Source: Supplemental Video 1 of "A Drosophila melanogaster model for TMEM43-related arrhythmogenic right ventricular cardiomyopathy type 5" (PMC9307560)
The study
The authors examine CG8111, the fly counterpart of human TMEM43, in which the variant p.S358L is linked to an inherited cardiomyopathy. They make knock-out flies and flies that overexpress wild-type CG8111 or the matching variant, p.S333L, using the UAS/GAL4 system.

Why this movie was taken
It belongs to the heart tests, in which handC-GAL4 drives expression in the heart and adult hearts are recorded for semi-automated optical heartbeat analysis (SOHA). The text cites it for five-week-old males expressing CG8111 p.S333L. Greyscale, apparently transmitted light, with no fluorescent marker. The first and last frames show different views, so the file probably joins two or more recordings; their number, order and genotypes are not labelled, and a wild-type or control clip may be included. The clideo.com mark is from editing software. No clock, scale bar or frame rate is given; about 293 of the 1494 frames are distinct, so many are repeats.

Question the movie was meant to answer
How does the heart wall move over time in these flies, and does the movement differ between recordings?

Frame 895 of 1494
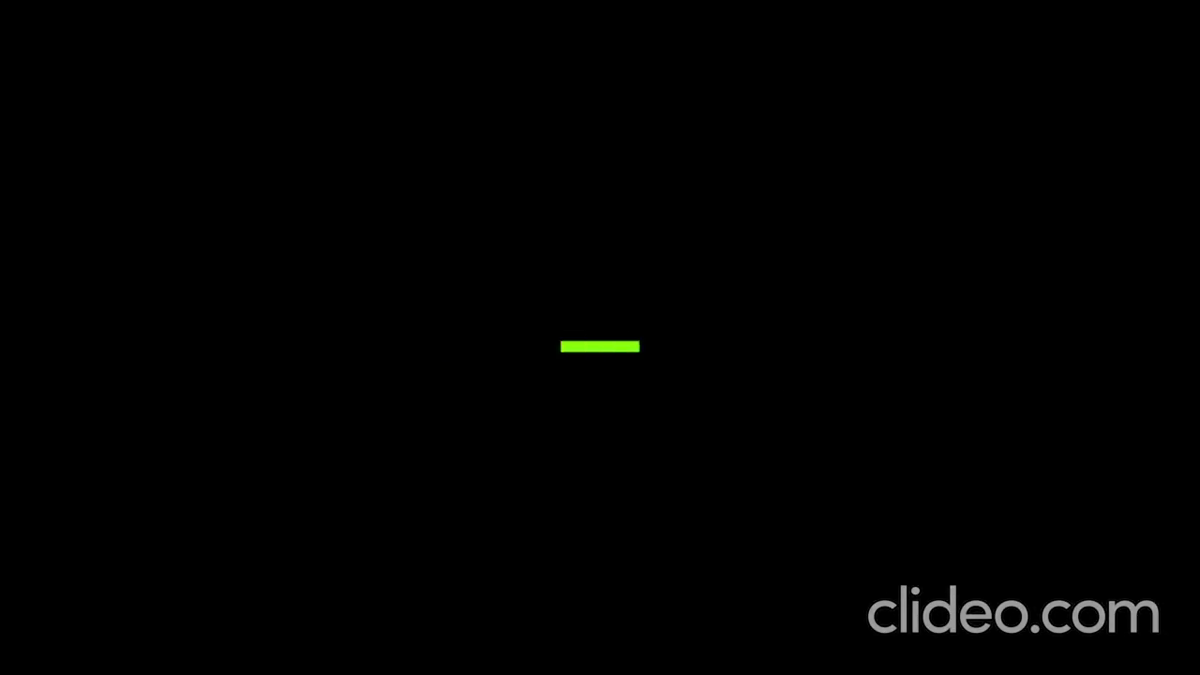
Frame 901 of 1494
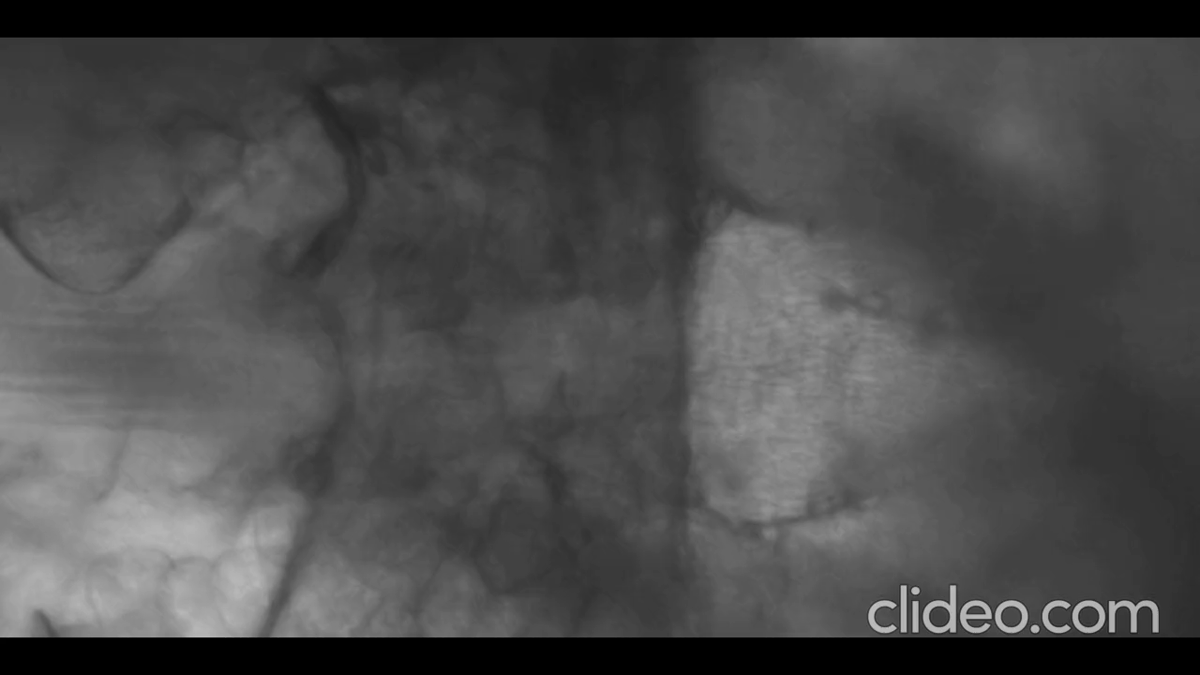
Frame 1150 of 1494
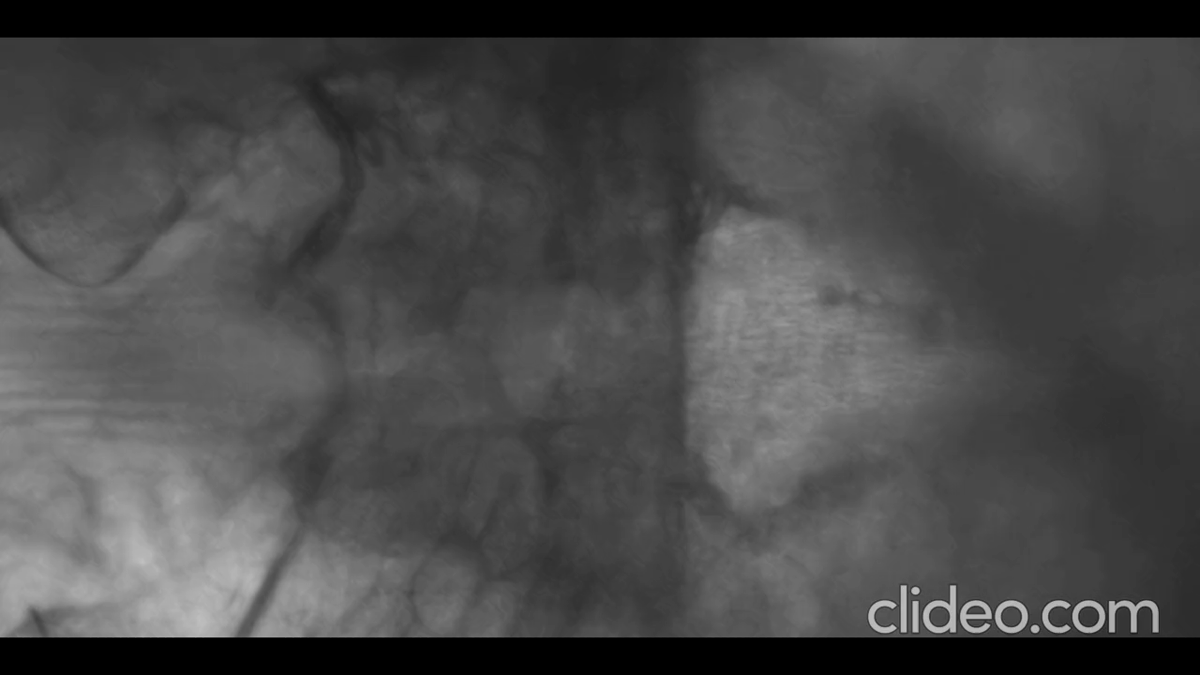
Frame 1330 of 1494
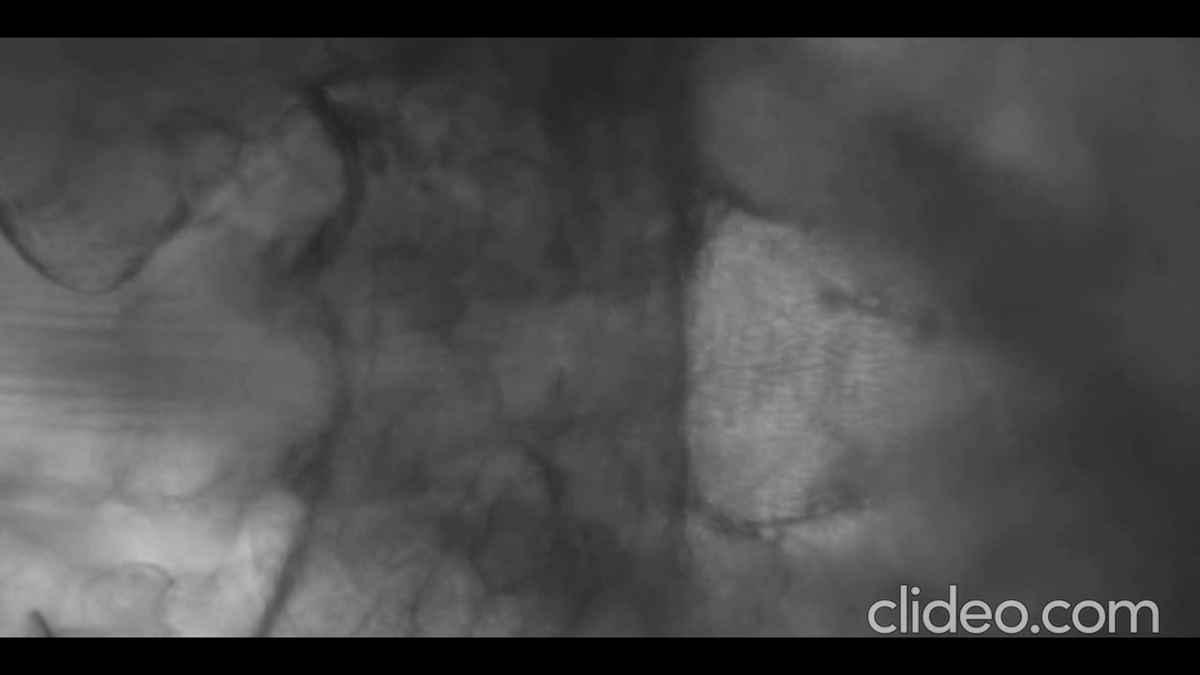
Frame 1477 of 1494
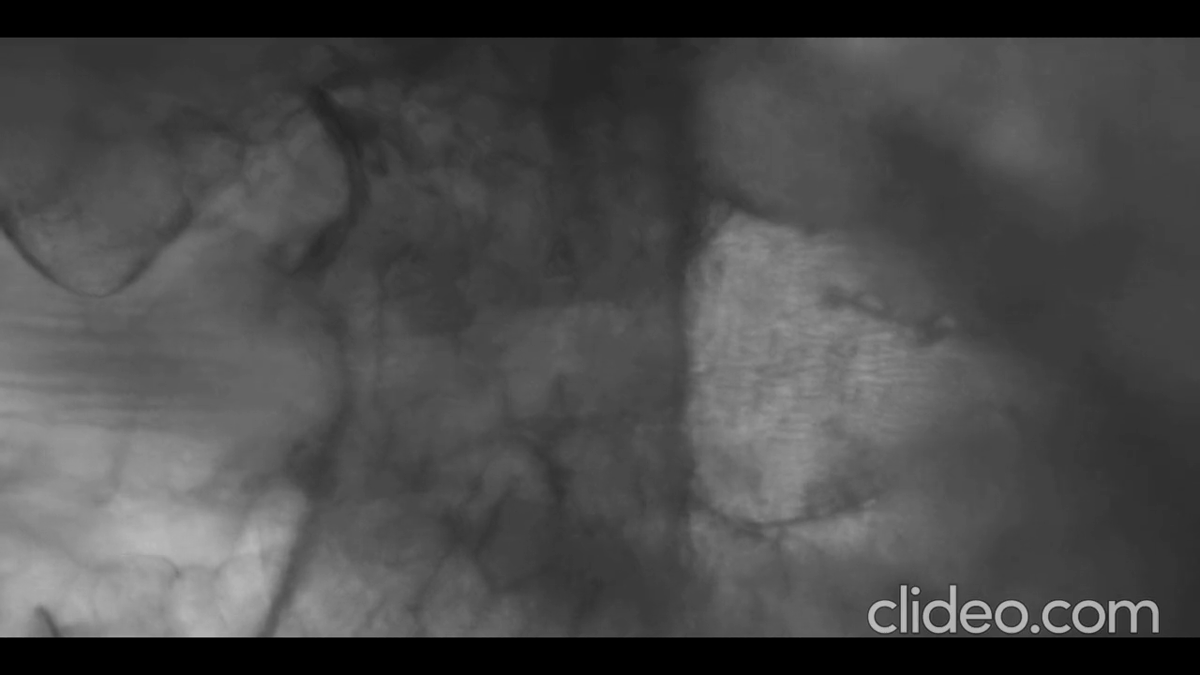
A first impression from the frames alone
The p.S333L heart repeatedly stops in diastole and restarts with full contractions. Seen: pauses of about 177, 60 and 105 frames separate beats, and the striated relaxed texture is held throughout. Sampled stills in the longest pause (1023, 1061, 1099, 1136, 1150) show neither the lengthwise-fibre stretch nor the striated stretch contracting. Beats at about 1177 and 1363 are as complete as earlier ones. The 42-frame gap (937 to 979) also exceeds the first fly's maximum of about 36, so irregularity begins before the long arrest. Arrest of this kind has already been reported by the same laboratory for heart-specific p.S333L, so it is not new. What this movie adds is that both visible stretches stop together, so no local contraction escapes within the view. Inference: initiation fails, or conduction fails upstream of the visible segments, while contractility is kept. There is one animal per genotype.

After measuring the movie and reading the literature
Mutant fly heart stops for seconds, then restarts
In one old male fly carrying the disease-like protein in its heart, everything visible of the heart rests relaxed three times, for up to about eight seconds, and then beats fully again, which is exactly what the authors cited this movie to show.

The observation is real, and it is what the paper made this movie to show. What causes the pauses cannot be tested here: there is no calcium or voltage signal, only part of the heart is in view, and there is one animal per genotype.

The file joins one wild-type-overexpressing and one p.S333L male, each named on a title card. The mutant heart beats 12 times, with 3 long pauses among 11 intervals (176.6, 60.8 and 102.3 frames; the rest 18-42). The wild-type heart has none among 21 intervals, maximum 36.

The pauses are true rest. In the longest, the striated stretch never moved more than 3% of the way to contraction, on a measure that scores 0.77-1.00 in 8 of 8 tested beats. The lengthwise and covered middle stretches were also far below beat level. Against this, isolated tiles reached 40% of beat change, but never as a coherent region. Pause frames still change slightly whereas title cards do not, so no still image was inserted.

The 3 beats that end pauses have ordinary amplitude in every region. Peak motion energy ranked two of them lowest of 12, probably from coarse sampling, so I claim neither weakening nor strengthening. Both exposed stretches begin each beat together within the 140 ms sampling; a cruder measure had the left leading, so direction is undecided.

The figure supplies a clock. Beat spacing in the Fig. 6b mutant trace matches the last four movie intervals (CV 0.019; 0.1% of shuffles do as well). I infer that it is the same recording at 0.046 s per frame, making the pauses about 8.1, 2.8 and 4.7 s. The wild-type clip matched nothing, so the reader's 42-versus-36-frame comparison is weak.

Reversible diastolic arrest of the visible heart is shown. Failed initiation or conduction out of view is the likeliest reason, but failure of excitation to cause contraction is not excluded. The link to the variant rests on Fig. 6a, where arrhythmia is raised in mutant males over driver-only, UAS-only and wild-type controls.

The text reports 'heart arrests for several seconds' citing this video, with fractional shortening unaffected, and Fig. 6 plots 'diastolic arrest'. A later paper repeats it, the knock-in lacks it, and asystoles in old flies are known. Fig. 3 shows knock-out hearts without significant change; Figs 4 and 7 and the supplement's legends hold no rhythm data. Only the regional stillness is extra. Confirmed, already published, low interest.

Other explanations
1. Conduction block out of view with a pacemaker still firing. FOR: cannot be seen here. AGAINST: no clear multiples of a basic period, but base intervals (18-42 frames) vary too much to exclude it. About 25%.
2. Excitation arrives without contraction. FOR: CG8111 is an ER/SR protein, so calcium release could fail. AGAINST: all visible stretches fail together and recover at once at full amplitude. About 12%; untested.
3. Editing artefact. FOR: edited file. AGAINST: live pixel change in pauses, and spacing matching the published trace. Under 2%.
4. Separate question of cause: ageing asystole or decline of this one preparation. FOR: asystoles rise in old wild-type flies (PMC4087024). AGAINST: same-age controls in Fig. 6a. Not excluded for this individual; about 15%.

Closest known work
Nearest: PMC9307560 (source, opened): same finding and same movie; left over is only the region-by-region stillness and beat-by-beat measurement.
PMC12618784 (same laboratory, passages opened): 'reversible diastolic heart arrest in 5-week-old flies' from heart-specific p.S333L; adds mitochondrial damage.
PMC13133764 (same laboratory, passages opened): knock-in p.S333L has no significant change of heart rate or rhythmicity.
PMC4087024 (passages opened): asystoles and ectopic beats rise with age, by GCaMP; other genotype.
PMC5459509 (passages opened): longer diastolic intervals and arrhythmia in sei/hERG mutants.

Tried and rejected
Partial contraction during the longest pause: at most 3% of a beat in the striated stretch; scattered tiles only. Beat direction: two onset measures disagree, so none claimed. Weak or potentiated first beat after a pause: motion energy hinted weaker, amplitude slightly larger, n = 3, neither claimed. Two resting positions of the lower border of the striated stretch (index about 1 at 904 and after 1285, about 0 at 946-1267): long pauses occur in both, so it does not explain arrest; probably neighbouring tissue or preparation movement (inference). WT clip against the Fig. 6b WT trace: no match.

